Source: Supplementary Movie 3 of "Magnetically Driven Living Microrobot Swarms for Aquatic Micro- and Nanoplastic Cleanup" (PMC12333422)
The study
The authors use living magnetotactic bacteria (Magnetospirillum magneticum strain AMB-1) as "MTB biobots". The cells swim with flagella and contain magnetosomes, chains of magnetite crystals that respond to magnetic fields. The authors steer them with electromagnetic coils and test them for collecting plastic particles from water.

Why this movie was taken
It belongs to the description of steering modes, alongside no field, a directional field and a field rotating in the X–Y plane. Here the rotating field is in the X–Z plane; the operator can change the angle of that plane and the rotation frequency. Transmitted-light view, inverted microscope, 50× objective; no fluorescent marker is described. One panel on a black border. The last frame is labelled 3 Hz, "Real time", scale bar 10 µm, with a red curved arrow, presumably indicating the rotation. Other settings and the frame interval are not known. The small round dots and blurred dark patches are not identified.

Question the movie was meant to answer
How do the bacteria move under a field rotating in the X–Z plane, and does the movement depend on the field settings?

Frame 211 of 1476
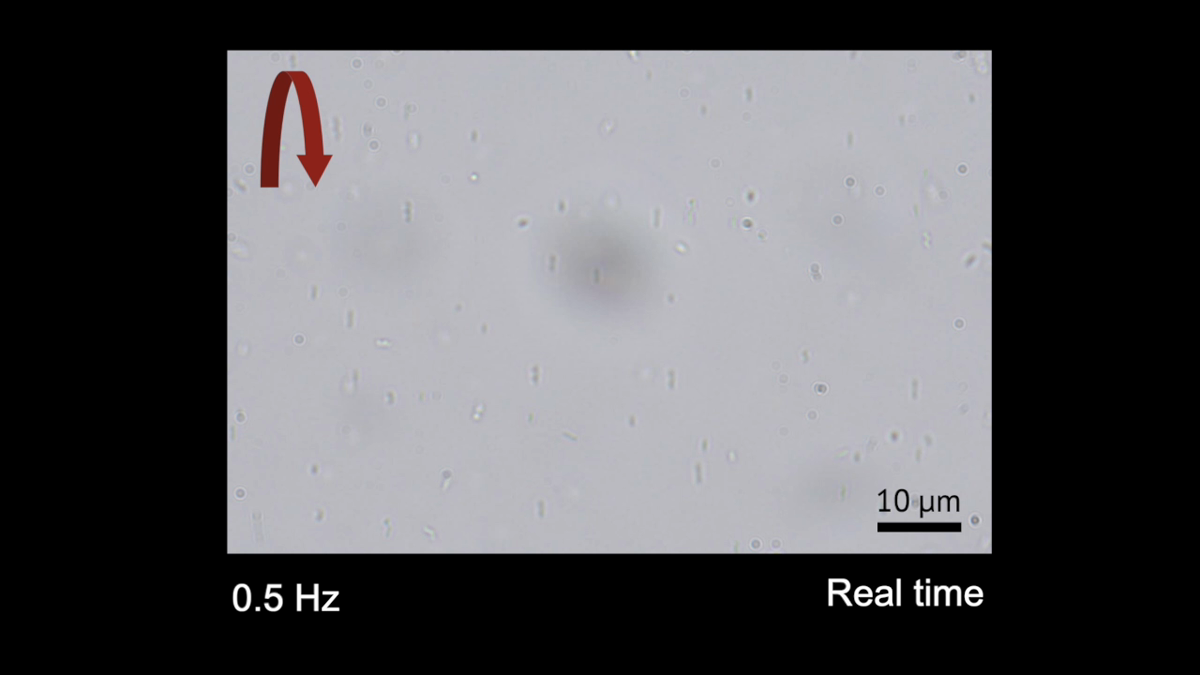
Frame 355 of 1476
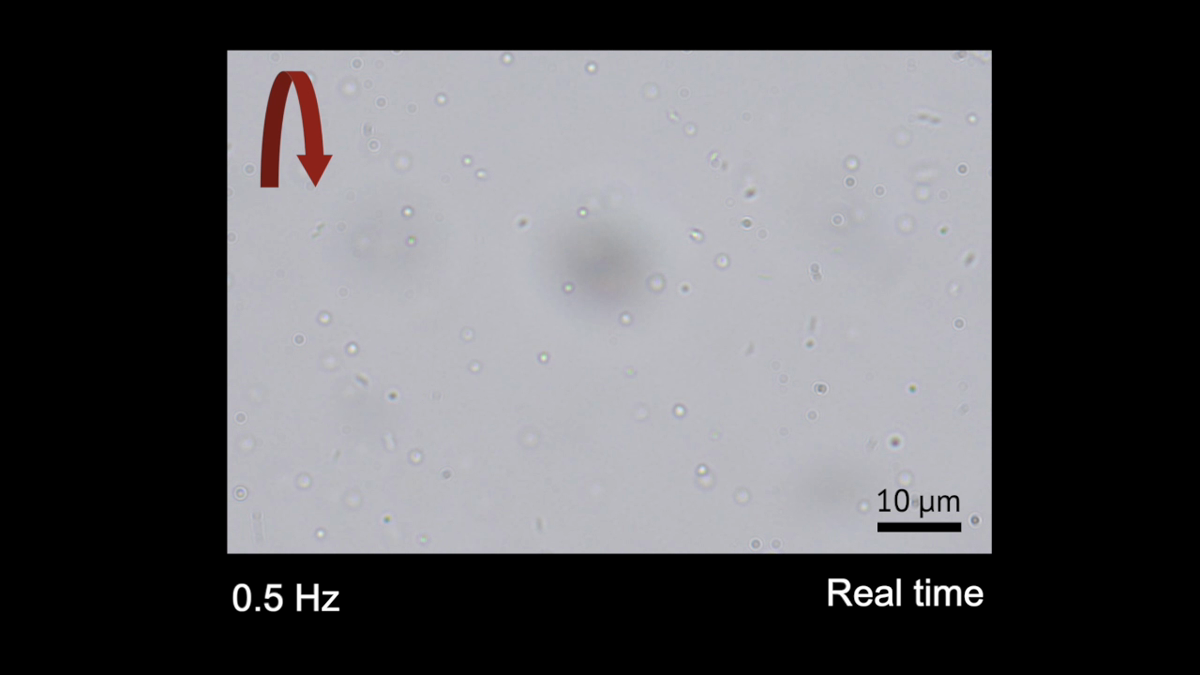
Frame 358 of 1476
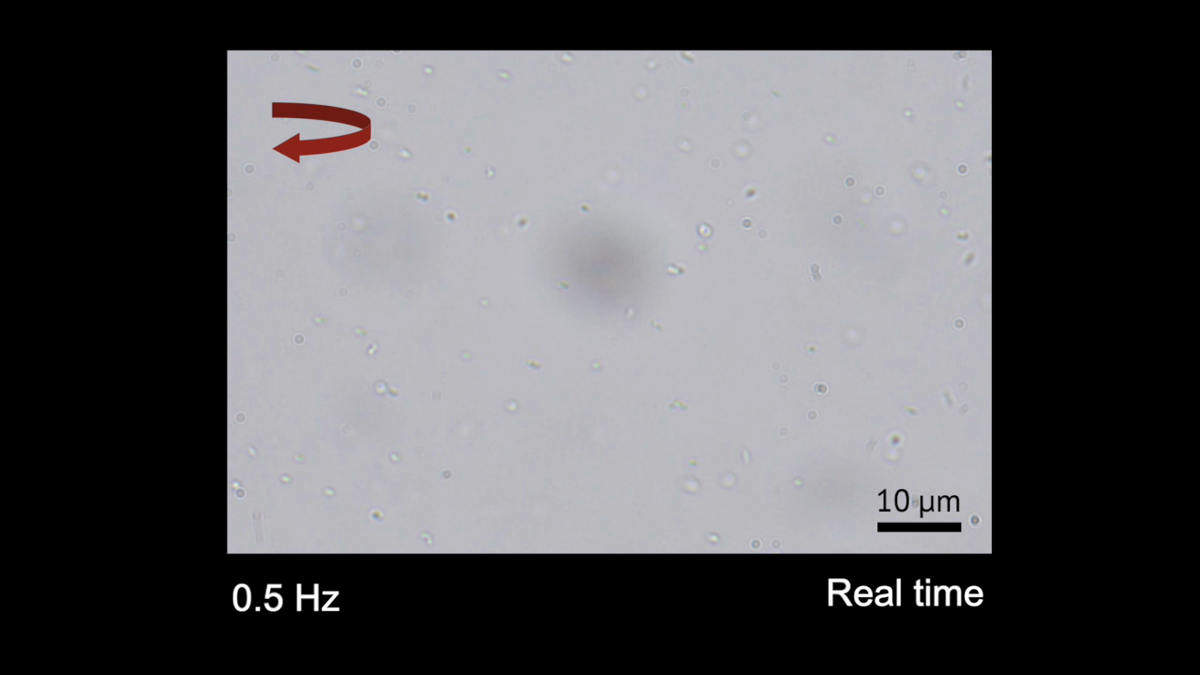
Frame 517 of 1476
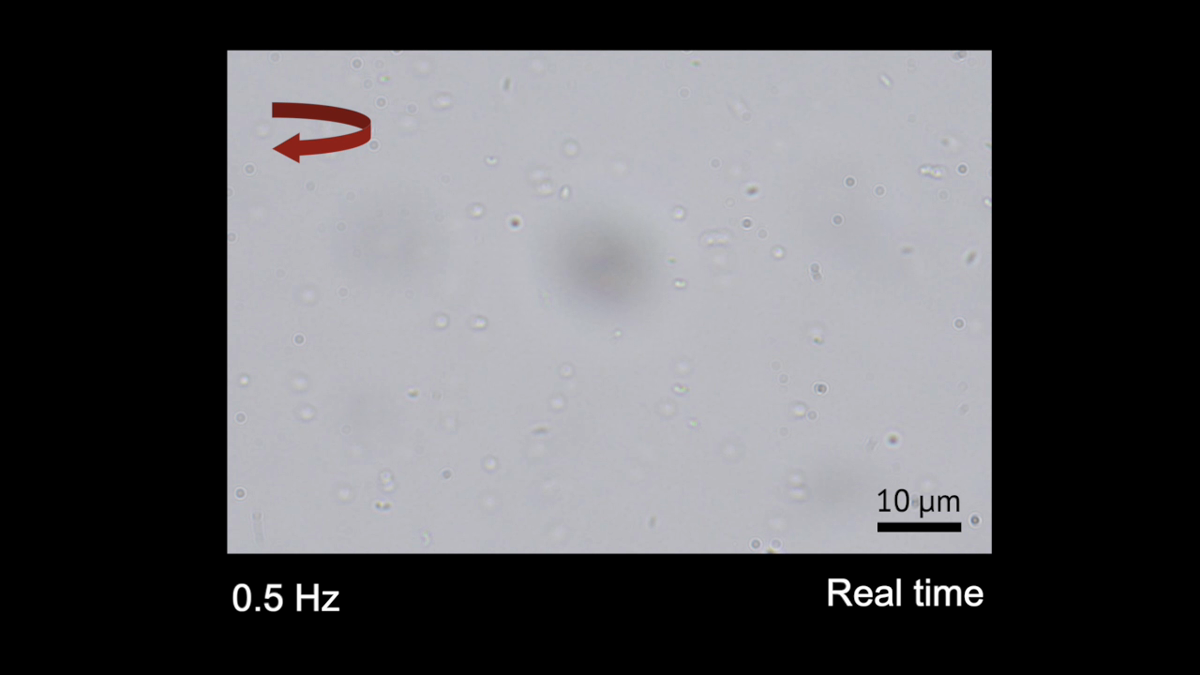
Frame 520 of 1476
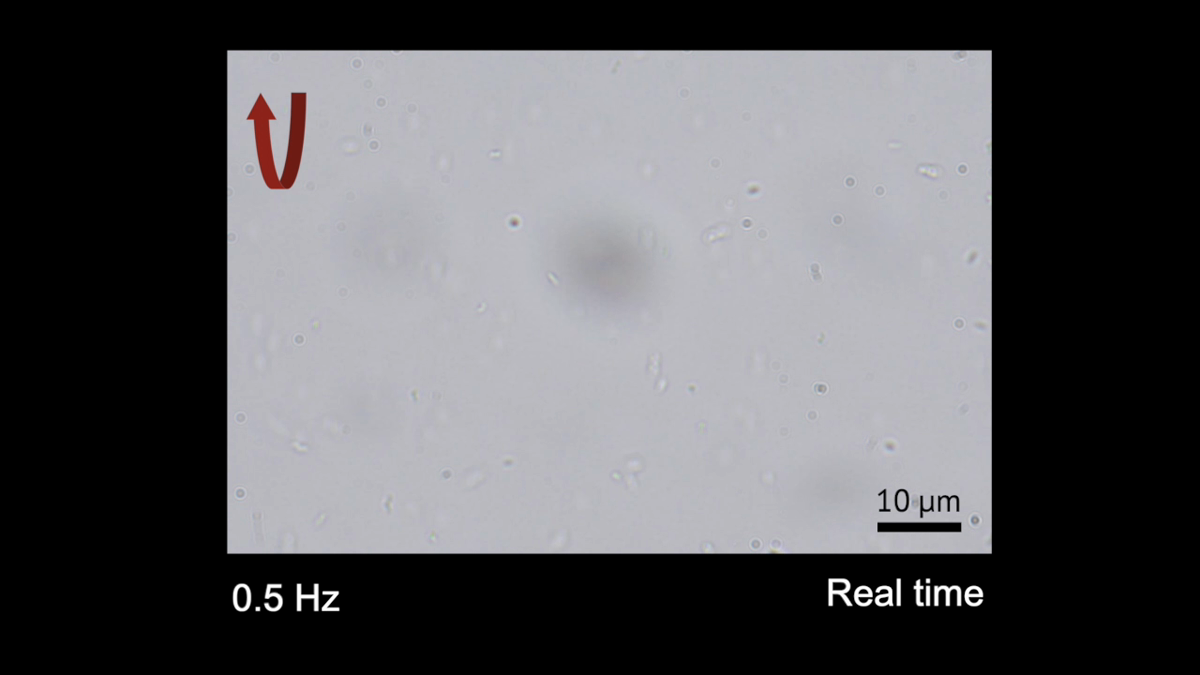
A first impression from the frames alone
At 0.5 Hz nearly the whole free population swims toward one magnetic pole; at 3 Hz a minority swings in opposite phase. Seen: in all four 0.5 Hz planes the followed cells swing to the same side of their loops at the same time, with very few exceptions. At 3 Hz, in another area, one or a few followed cells swing nearly opposite. Established: AMB-1 is usually described as axial, without a preferred pole, which would give two opposed phase groups. Inference: the suspension was polar, was selected by the coils or chamber before filming, or is layered so that opposite swimmers left the focal region. Alternatively the shared swing could include a fluid motion locked to the field, although cells swimming crosswise do not swing with the rest. The 3 Hz sample is small.

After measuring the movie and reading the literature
Magnetic bacteria loop in step, sharing one polarity
In a slowly turning vertical magnetic field most trackable swimming bacteria in view (148 of 164 track pieces) swing the same way at the same moment, as expected if they share one swimming polarity, while the claimed opposite-swinging minority at the faster setting comes down to one small cell that stays in place.

Magnetotactic bacteria are turned like compass needles, but which way they swim along the needle differs between cells. In a vertical rotating field, cells of opposite polarity trace loops in the same sense but half a turn apart. AMB-1 is often called axial, which would predict two opposed groups. The first reader saw one group at 0.5 Hz and a small opposed minority at 3 Hz. The decisive tests (field reversal, several heights, unexposed cells, beads or killed cells) cannot be run from these films.

The 0.5 Hz observation holds for the imaged layer. Correlating successive frames gives the displacements without linking cells. In four of four planes there is a single sinusoid (0.23-0.25) and almost nothing at the mirrored displacement (-0.001 to 0.006). Replacing a tenth of the field by the movie half a turn later raises the mirror signal above baseline in all planes; 5% does so in only two, and the response is uneven, so the limit is rough. Tracking gives 148 of 164 oscillating tracks within 60 degrees of the mean phase, 11 intermediate and 5 opposed. The opposed ones are small-amplitude, but five intermediate ones are large (31-44 px) and unexplained. Tracks are fragments, not distinct cells, and the 173 non-oscillating long tracks say nothing about polarity.

The 3 Hz statement does not hold as written. Fourteen of sixteen oscillating tracks share a phase. The two opposed ones come from one place, a small cell bobbing by 0.4 um through two planes; a pivoting or attached cell fits. Against this, the correlation mirror share is 21% and 37% in the last two planes, where signal is weak. A rare opposed swimmer cannot be excluded.

Other movies agree in part. Three of three marked cells circle in phase under the X-Y field by eye, although my automatic fit failed there. The leftward clip has one strong displacement peak; slow opposite movers appear in both directional clips.

One shared polarity is the inference; its cause is untested. Opposed cells may have gone to another wall: correlation is stronger in the arrowhead half-cycle in all four 0.5 Hz planes, suggesting loops share a height. Growth history is at least as plausible: in M. gryphiswaldense polarity is enriched by growth in oxygen gradients under a field.

The finding is ordinary. The source paper calls the motion synchronized and schooling-like without discussing polarity, and an earlier AMB-1 biobot paper says almost all cells are synchronized and move in the same direction, while repeating that cells have no preferred pole. What is added is a phase count and a rough limit on opposed cells.

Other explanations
1. Opposed cells at the same wall hidden by defocus: about 5-10%. Both polarities circle in the same sense (geometry), so opposed ones should come into focus half a turn later and give a mirror signal; it is near zero in both half-cycles. 2. Opposed cells collected at another height or wall: about 35%; untested. 3. Field-locked fluid motion carrying cells: under 5-10%. Many long tracks have near-zero amplitude at the same time, but some or most may be stuck, so this is not a bead control; low-Reynolds rotation would be expected to drive steady flow (established physics). 4. Axial cells, equal polarities, in the imaged layer: contradicted by checks. 5. The 3 Hz opposed cell as a true opposite-polarity swimmer: about 15%; a pivoting or attached cell fits better. 6. Stage or crop motion at 0.5 Hz: excluded, the zero-shift line stays fixed.

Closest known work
Nearest: PMC10016748 (passages opened), an earlier AMB-1 biobot paper with the same type of experiment; says almost all AMB-1 are synchronized and move in the same direction, while also saying each cell shows no preferred seeking polarity. Same: one-direction AMB-1 population. Left as new here: only the phase count in a vertical rotating field and the rough limit on opposed cells. PMC13154873 (passages opened): in M. gryphiswaldense polarity is enriched by growth in an oxygen gradient with a field, weakly in the geomagnetic field, never to one type exclusively; reports the earlier suggestion that the axial label may be a cultivation artefact. Differs: species and assay. PMC6056624 (opened): AMB-1 U-turns on field reversal; no polarity fraction in the passages read. PMC4573727: unavailable. PMC10525280: opened, no match for polarity. PMC11293504: abstract only.

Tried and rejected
Frames 157-208 and 841-892 are frozen title stills, excluded. Automatic circle fit in the X-Y movie discarded: tracks shorter than one turn, implausible radii; its two coloured tracks disagreed in phase. Tracking in the leftward clip not relied on, link distance 14 px against about 16 px per step. A first montage script failed, rerun as a check. The 37% mirror share in the last 3 Hz plane is reported but not interpreted: weak signal, and the clip is rescaled at about frame 1330.

